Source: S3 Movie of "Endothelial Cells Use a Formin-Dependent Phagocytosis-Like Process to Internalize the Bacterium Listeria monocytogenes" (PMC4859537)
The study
The authors infect cultured primary human umbilical vein endothelial cells (HUVEC) with the bacterium Listeria monocytogenes and ask how these cells take bacteria up and how infection proceeds afterwards. Because HUVEC are sensitive to the bacterial pore-forming toxin listeriolysin O (LLO), most experiments use a strain with a point mutation in LLO (G486D).

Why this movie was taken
It is the reference for movies of the LLO-mutant strain. HUVEC are infected with strain JAT607, which has wild-type LLO and carries red fluorescent protein under the actA promoter, a reporter described as switched on in the host cell cytoplasm. Single panel: grey is a transmitted-light (phase-contrast-like) view of the cell layer; green is most likely the bacterial fluorescence shown in false colour, as in the companion movies, though this caption does not say so. Playback is 100 times real time; 125 frames. Frame interval, time after infection and scale are not given.

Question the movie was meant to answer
How do bacteria with wild-type LLO behave in a HUVEC layer over time, for comparison with the LLO-mutant strain?

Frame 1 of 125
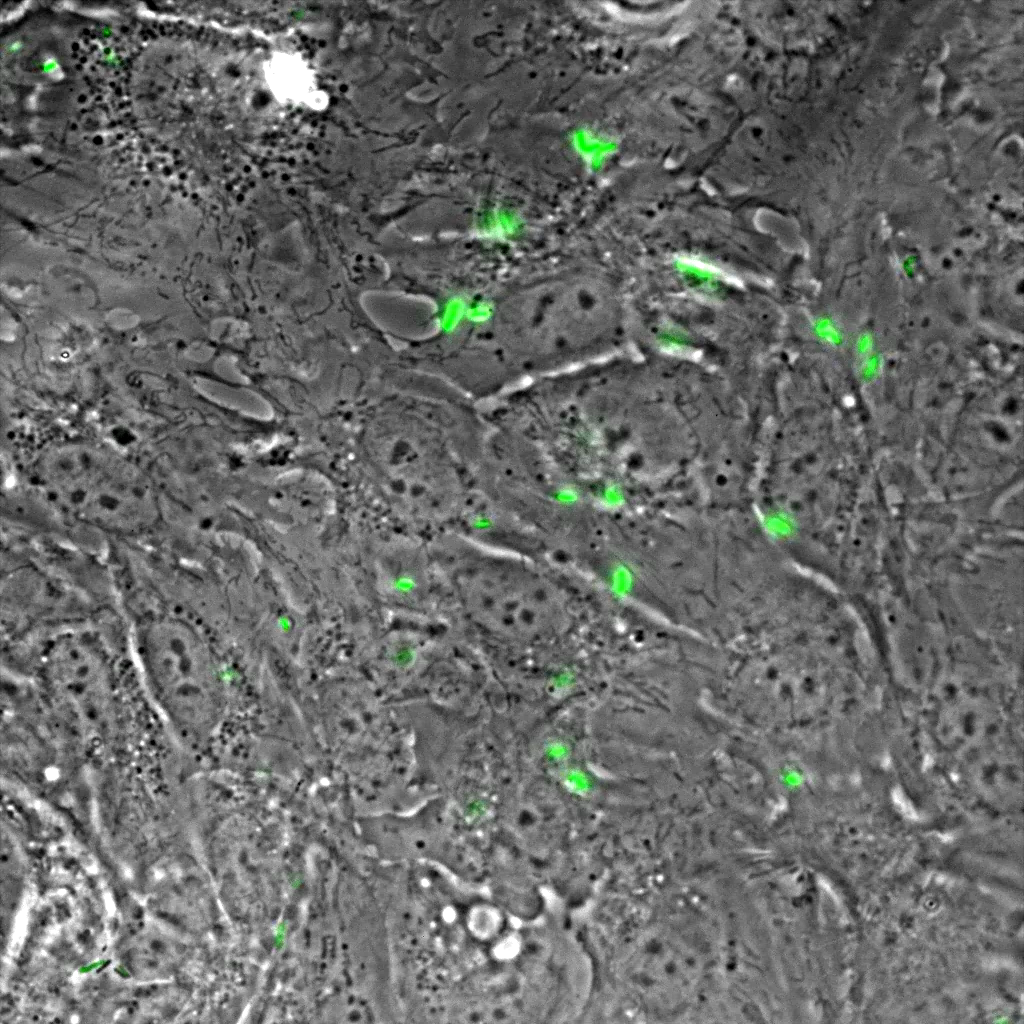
The endothelial layer is already infected, and many bacteria have probably reached host cytosol, because the actA reporter is on at scattered sites across several cells. These HUVEC are still spread and largely confluent: nuclei with dark nucleoli, thread-like mitochondria and overlapping bright margins remain clear. Some stress or damage is already present, including a cell packed with dark perinuclear granules, probably lipid droplets, beside a very bright, rounded body that may be a dead cell, and a few pale, vacuole-like compartments.

In other work, Listeria taken up by a host cell uses LLO, with phospholipases, to perforate its vacuole and escape. In the cytosol, PrfA activity raises actA expression; ActA recruits Arp2/3, and the resulting actin tail pushes the bacterium through the cytoplasm and into neighbours. LLO that keeps acting can also injure the host membrane, so the movie asks how wild-type toxin balances bacterial growth and spread against endothelial survival.

Here the bacteria appear as single rods, pairs and small clumps, consistent with limited replication so far, although clumps could also have entered together. Blurred signals probably lie at other depths. Bacteria that have not induced actA would go uncounted, and one still image cannot show which are moving.

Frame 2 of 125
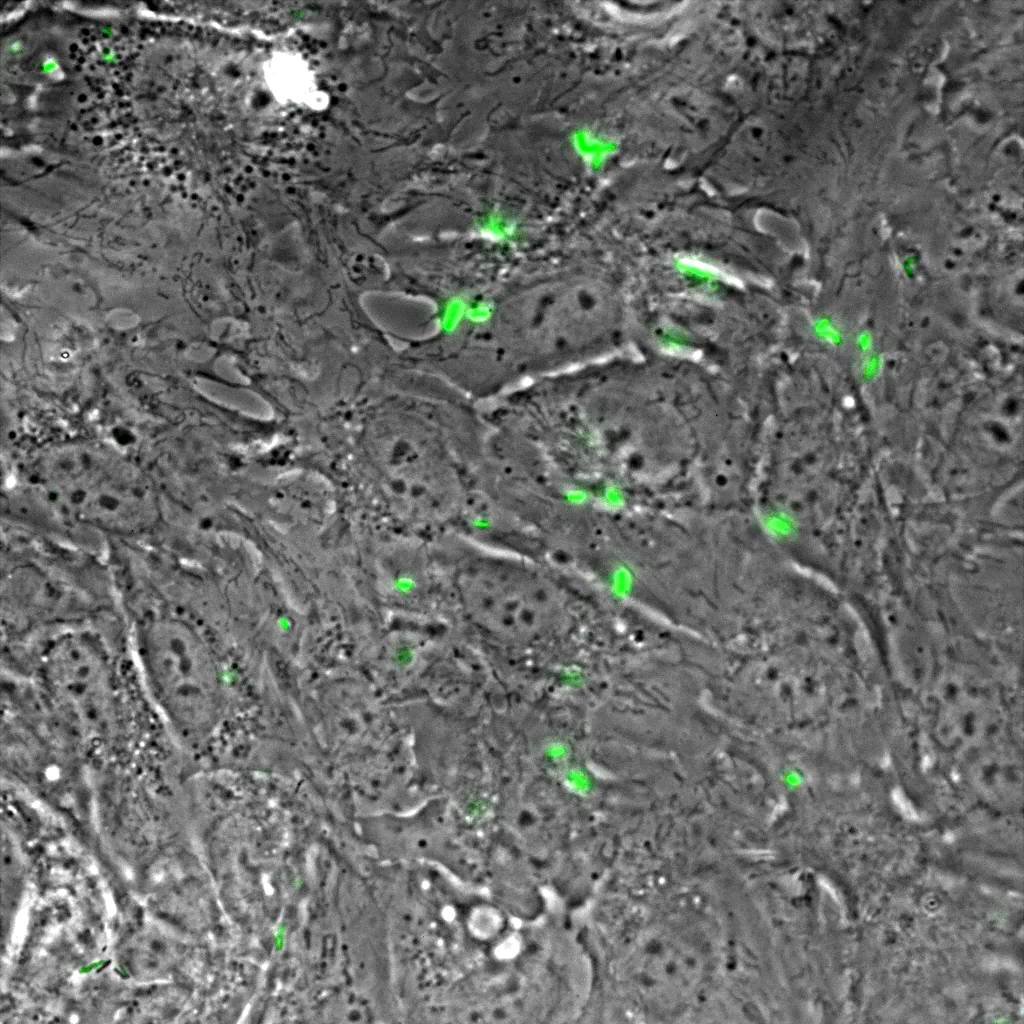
One bacterium is probably already being driven through the cytoplasm, while most stay put over this single step. Beside a nucleus, one rod of a neighbouring pair closes part of the gap to its partner, covering about half its own length; the partner, the large clumps and most single rods keep their places against host landmarks. A thin dark line lies at the rod's trailing pole. That could be the start of an actin tail built through ActA and Arp2/3, but a host fibre would look similar, and nearby granules also rearrange, so one step cannot exclude host transport. A blurred bacterium farther down the layer shifts by less than its own width.

Reporter-positive sites have not clearly multiplied, as expected if bacterial division takes far longer than one frame. The endothelial cells keep their margins and nuclei, while their granules and mitochondria shift slightly, consistent with active transport in living cells. The very bright rounded body and the vacuole-like compartments hardly change, so no new toxin injury is evident.

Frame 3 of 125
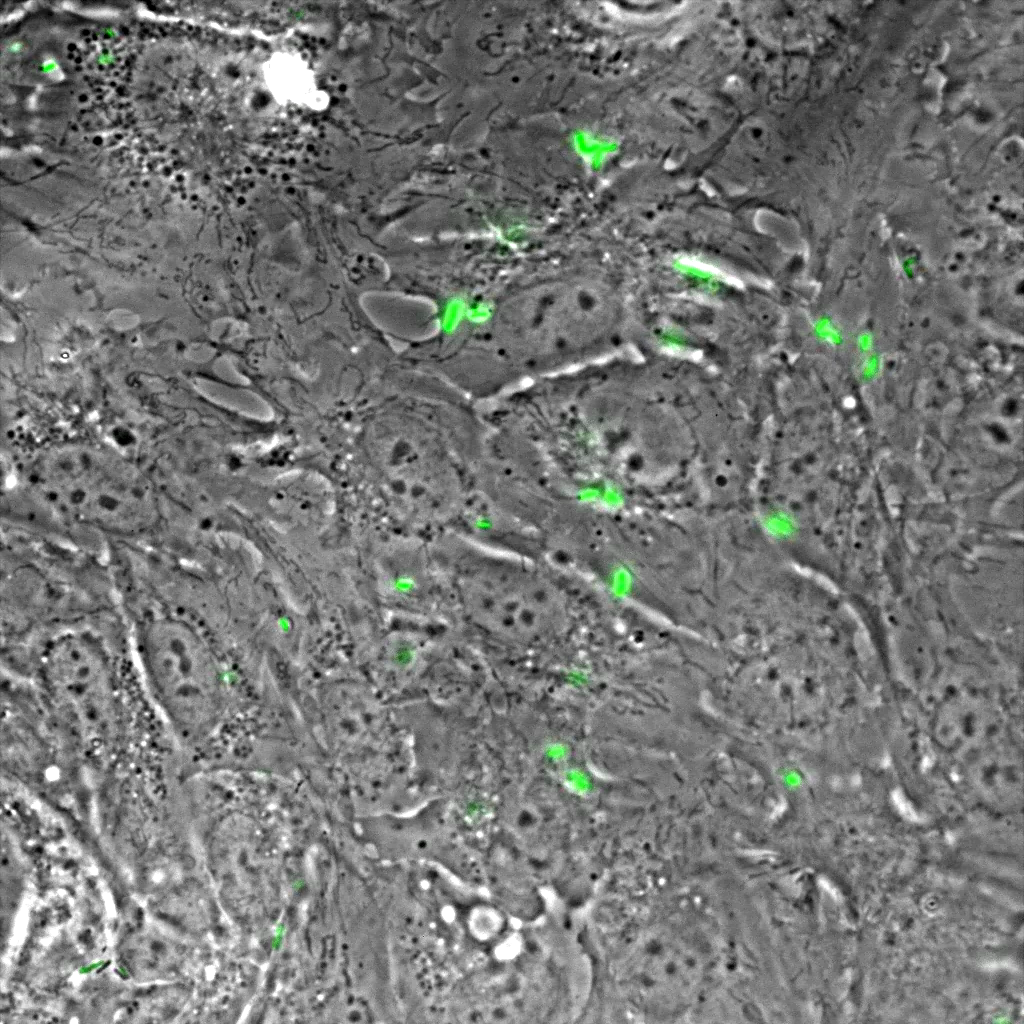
One bacterium is now clearly travelling, and it leaves a trace behind it. The rod beside the nucleus again covers about half a body length in the same direction, until its signal touches that of its nearly stationary partner. A thin, curved dark line now occupies the cytoplasm the rod has just left and meets its rear pole. This favours propulsion by an actin tail over motor-driven transport or flow, though actin is unlabelled and a host fibre there is not excluded. The blurred bacterium farther down also shifts again, slightly.

Above the neighbouring nucleus, a diffuse reporter signal fades sharply and shifts slightly, leaving bright, branching streaks at the same place. The bacteria there have probably moved in depth, and the streaks may be the bacteria or their trails seen out of focus rather than a host structure; a fall in actA expression would not remove existing fluorescent protein this quickly, though bacterial lysis cannot be excluded.

Reporter-positive sites have not clearly increased, and the endothelial margins, nuclei and vacuole-like compartments persist, so toxin injury is not visibly advancing.

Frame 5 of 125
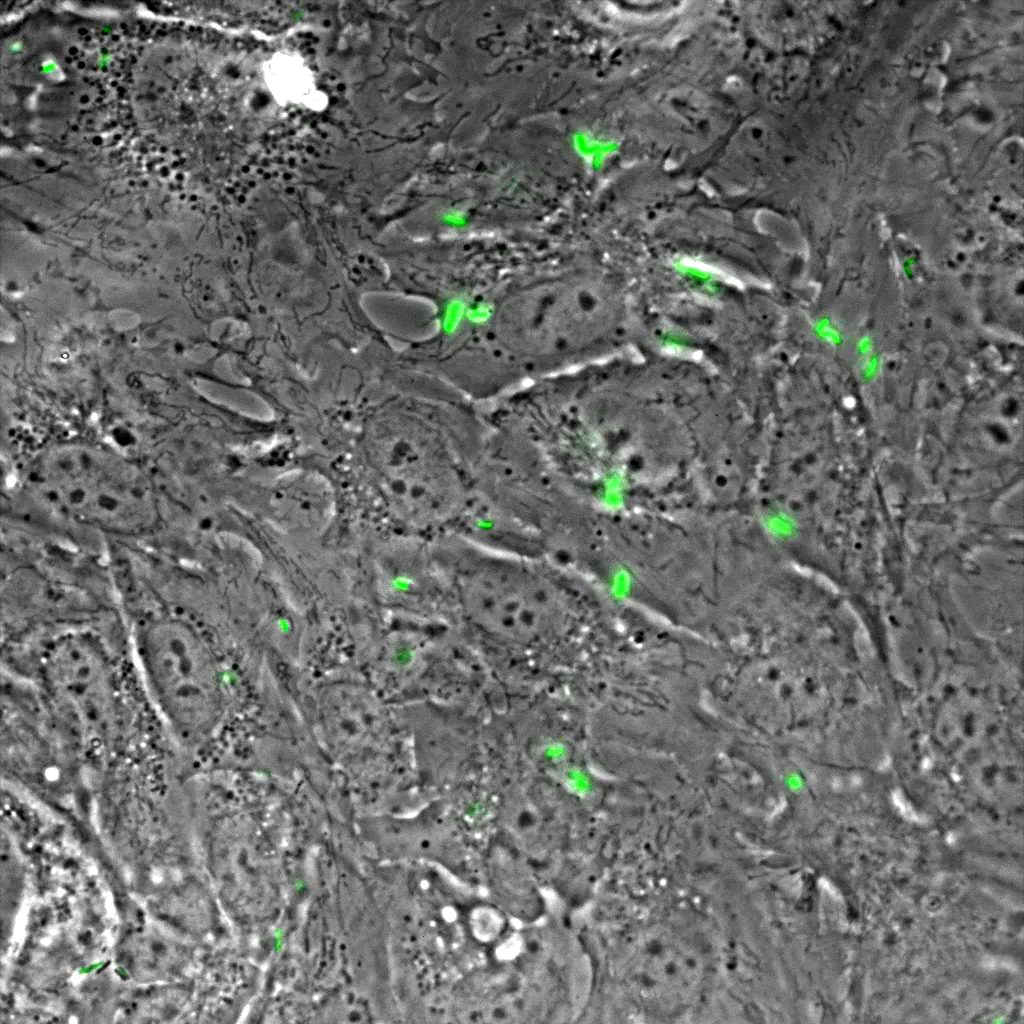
At least two bacteria are now travelling through the host cells while most stay anchored, which makes active movement more likely than passive jiggling. Beside the nucleus, the moving rod passes its partner: their signals merge, then a second signal appears on the nuclear side while the partner keeps its place. The rod is therefore curving toward the nucleus rather than the pair pivoting together. The thin dark line along its earlier path is fading. A short actin tail that disassembles behind the bacterium would do this, while a lasting host fibre would not, although actin itself is unlabelled.

Above the neighbouring nucleus, a faint signal appears to one side of where the diffuse one faded, then sharpens into a compact, bright bacterium about two body lengths from that site. A weaker signal remains nearby, probably a second bacterium. This probably reflects movement sideways and in depth, and weakens the earlier lysis alternative. The blurred bacterium farther down drifts and almost vanishes, probably leaving focus.

Bacterial numbers have not clearly risen, and the endothelial cells show no new rounding or loss of margins.

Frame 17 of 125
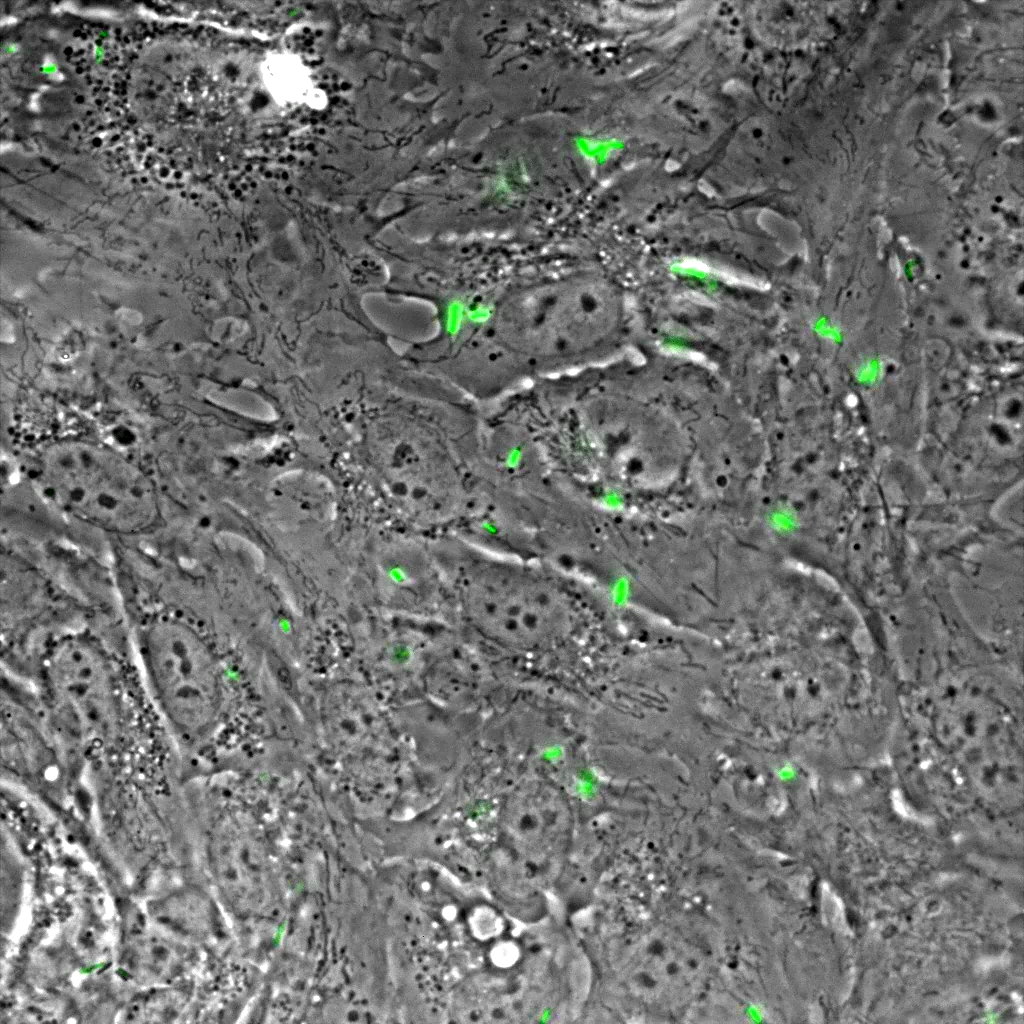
One bacterium has looped through the crowded perinuclear region and out into thinner cytoplasm. After passing its partner, the rod's signal becomes diffuse among the granules and mitochondria, swings round beside the nucleus, then sharpens as it emerges on the far side and turns back toward the cell's edge, covering roughly a body length every couple of frames. The partner stays near the nuclear edge throughout. The diffuse signal moves continuously from one stretch to the next, so this is very probably the same bacterium; the faint signal remaining beside the nucleus was there from the start and marks another one. The curved, sustained path strengthens the case for ActA-driven actin propulsion, though no tail is clear in this stretch.

Above the neighbouring nucleus, the compact bacterium approaches the diffuse signal, merges with it, then blurs, again suggesting movement in depth. At another cell margin, the upper bacterium of a pair moves onto the lower one until their signals overlap.

Most bacteria remain anchored. New signals at the edge of the field could be arrivals and do not establish replication. The endothelial nuclei and margins persist, showing no obvious spread of toxin injury.

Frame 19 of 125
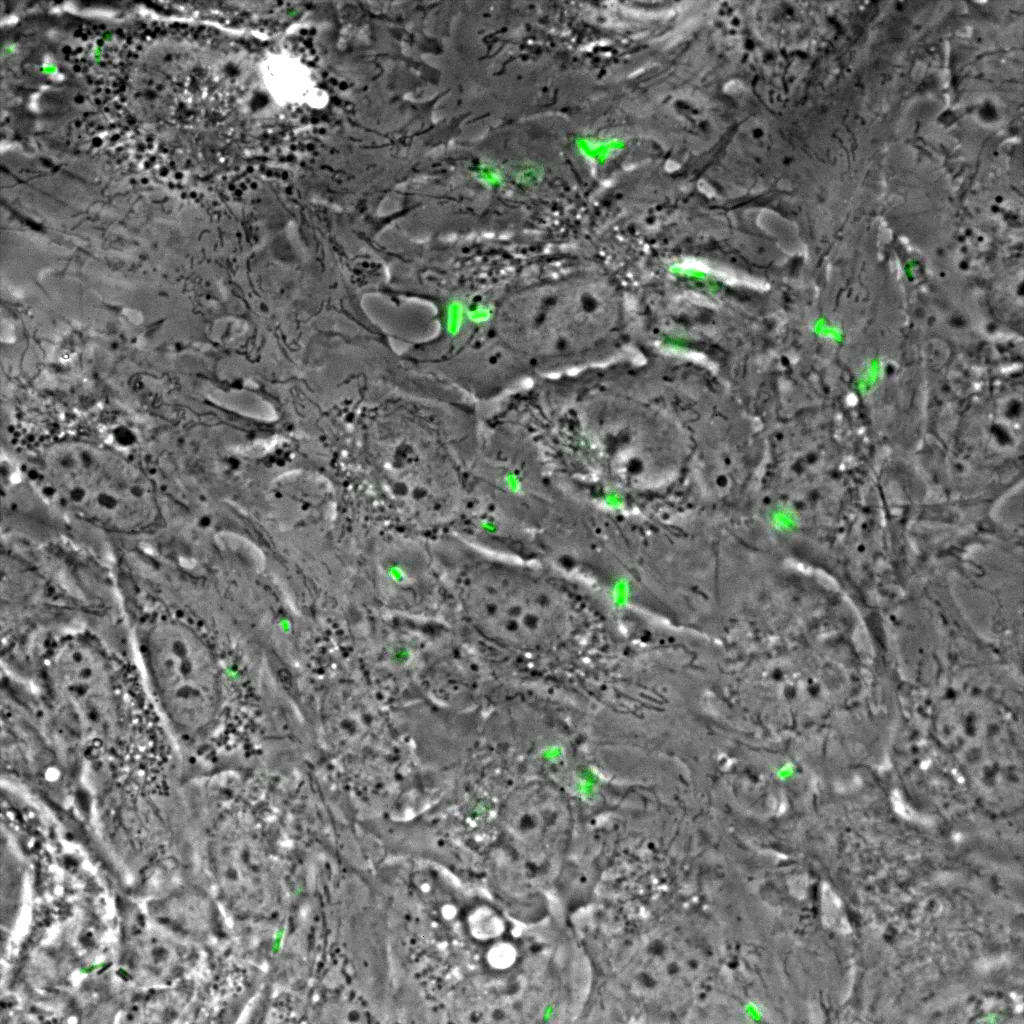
The bacterium in the thin cytoplasm is still driving toward the host cell's edge, advancing a little over half a body length per frame. Its long axis swings as its path curves, staying roughly aligned with travel. Force applied near one pole would do this, which further favours ActA-driven actin assembly over cytoplasmic flow; motor transport remains possible, and no tail is visible.

Above the neighbouring nucleus, the diffuse signal resolves into two bacteria, one sharper than the other, a couple of body lengths apart. They are probably the two that had merged there, now separating and coming back toward focus. Division is unlikely to separate daughters this far in two frames.

Near a small bright droplet, the overlapped pair of bacteria begins to part: its compact signal stretches toward the droplet. One of the two is sliding along or past the other, in the same direction as the earlier approach, at only a small fraction of the fast bacterium's pace. Two bacteria were distinct here before they overlapped, so this is not division.

Most other bacteria stay anchored, and the endothelial nuclei and margins look unchanged, so this motility is not yet accompanied by visible host damage.

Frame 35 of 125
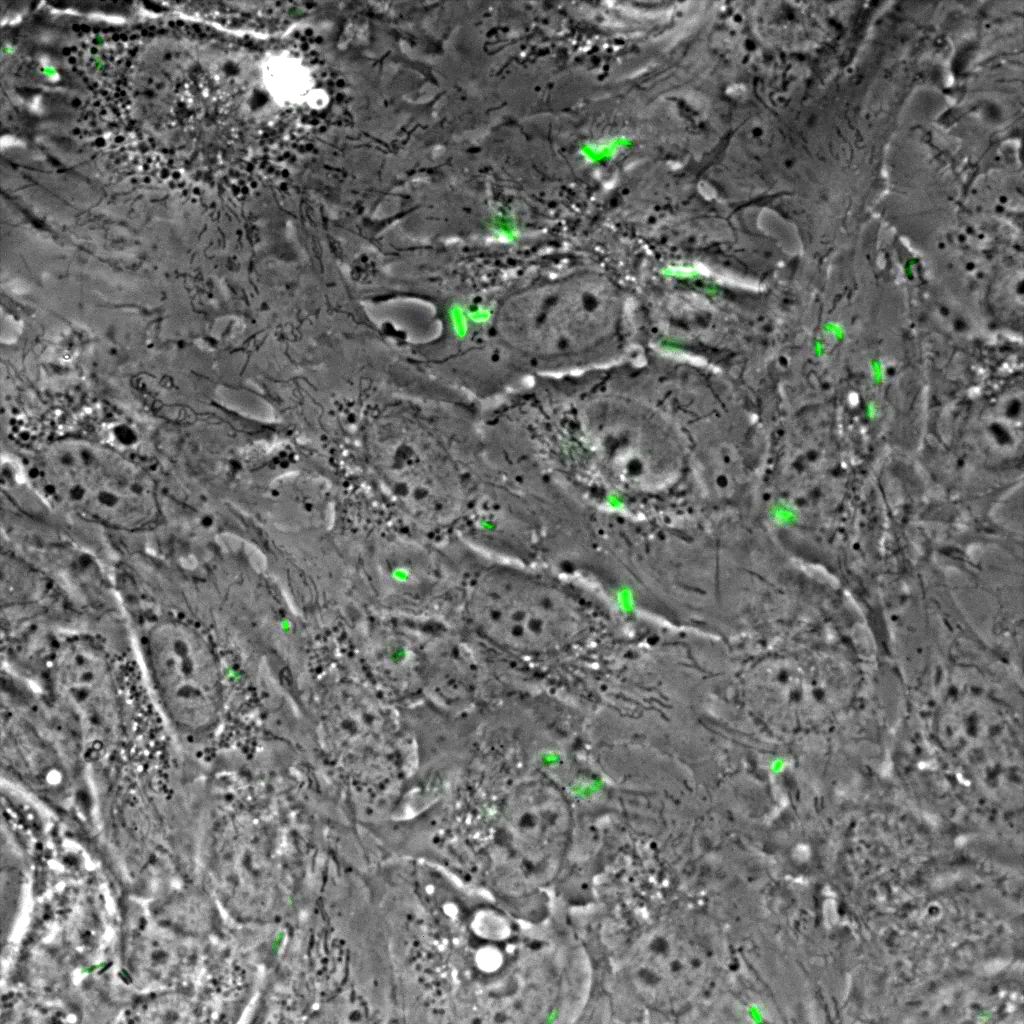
The travelling bacterium does not continue to the host cell's edge: it skirts the perinuclear region and arcs back toward the nucleus. It keeps much the same pace, a little over half a body length per frame, passes close beside the same stationary partner it passed at the start, then fades near the nucleus and is no longer visible. It has almost closed a full loop and has probably slipped above or below the focal plane. A steady pace round such a loop fits ActA-driven actin propulsion better than flow or travel along a straight microtubule, though no tail is seen.

In a neighbouring cell, the pair near the bright droplet separates fully, and one bacterium creeps on past the droplet at about a tenth of a body length per frame. It was distinct from its partner at the start, so this is slow movement, not daughters parting. A nearby bent chain also opens out and a short rod breaks away from its end; here recent division, weak actin pushing and joint entry all remain possible.

In the cell above, one of the pair disappears from view while the other blurs, then moves toward the granule-rich cytoplasm.

One vacuole-like compartment narrows and some margins remodel, but the endothelial cells remain spread, with no general toxin damage evident.

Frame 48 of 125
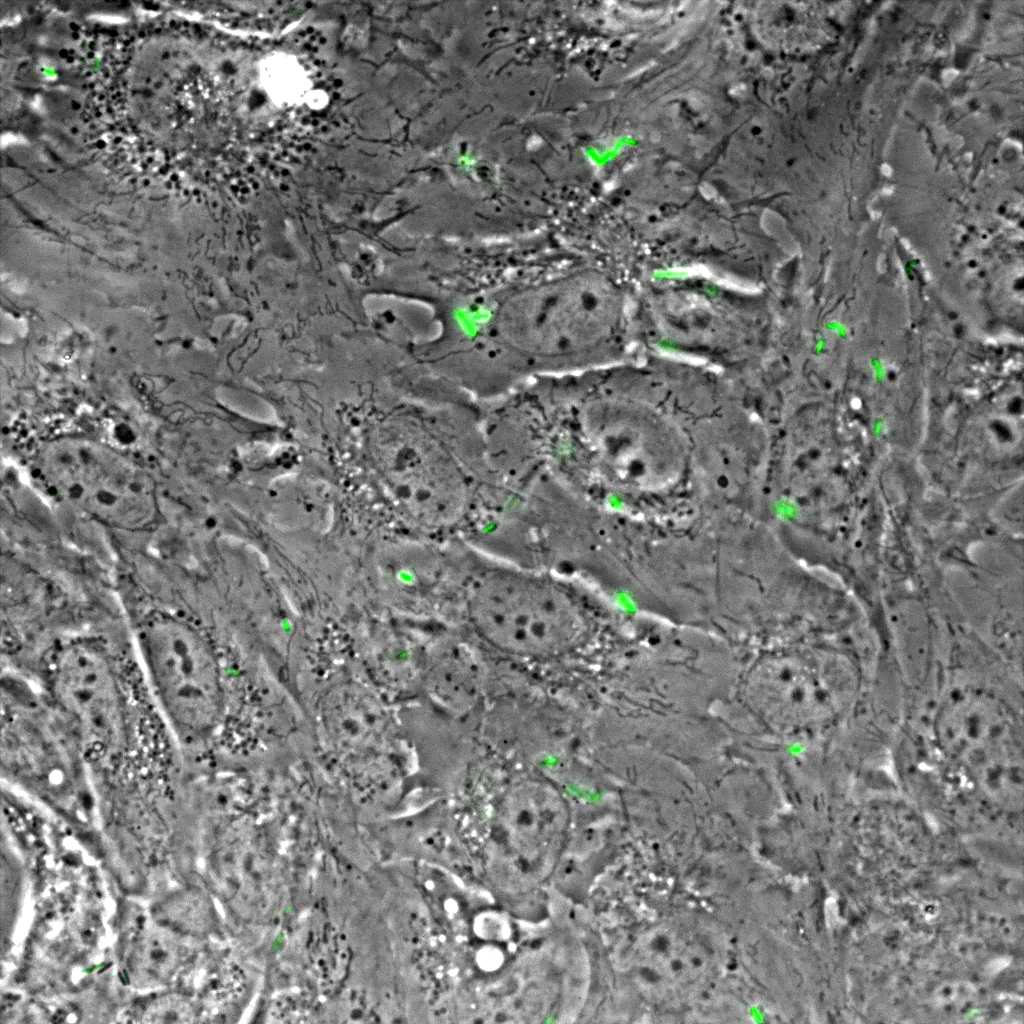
A bacterium drives out of the perinuclear region again with what is very probably an actin tail behind it. Diffuse signal beside the nucleus brightens, then a rod separates from it, passes beyond the mitochondria at about half a body length per frame, and blurs beside an anchored bacterium. It is probably the bacterium lost from focus on the other side of the nucleus. A dark streak appears behind it only after it has passed and reaches from its rear back along its path. A membrane fold or standing host fibre would have been there beforehand, so ActA-driven actin assembly is much the better explanation, though actin is unlabelled. As the rod arrives, the anchored bacterium swings to a new angle, perhaps nudged. Faint signal left at the nucleus marks the other bacterium there.

In the cell above, two blurred bacteria part, approach and part again, until one sharp signal appears well away from the granules. This could be either bacterium, since both pass in and out of focus.

The bright pair beside that cell's nucleus pivots into a V, and the bacterium creeping past the bright droplet slows nearly to a stop. Most others stay anchored. Endothelial margins and nuclei persist, so movement continues without visible widespread toxin damage.

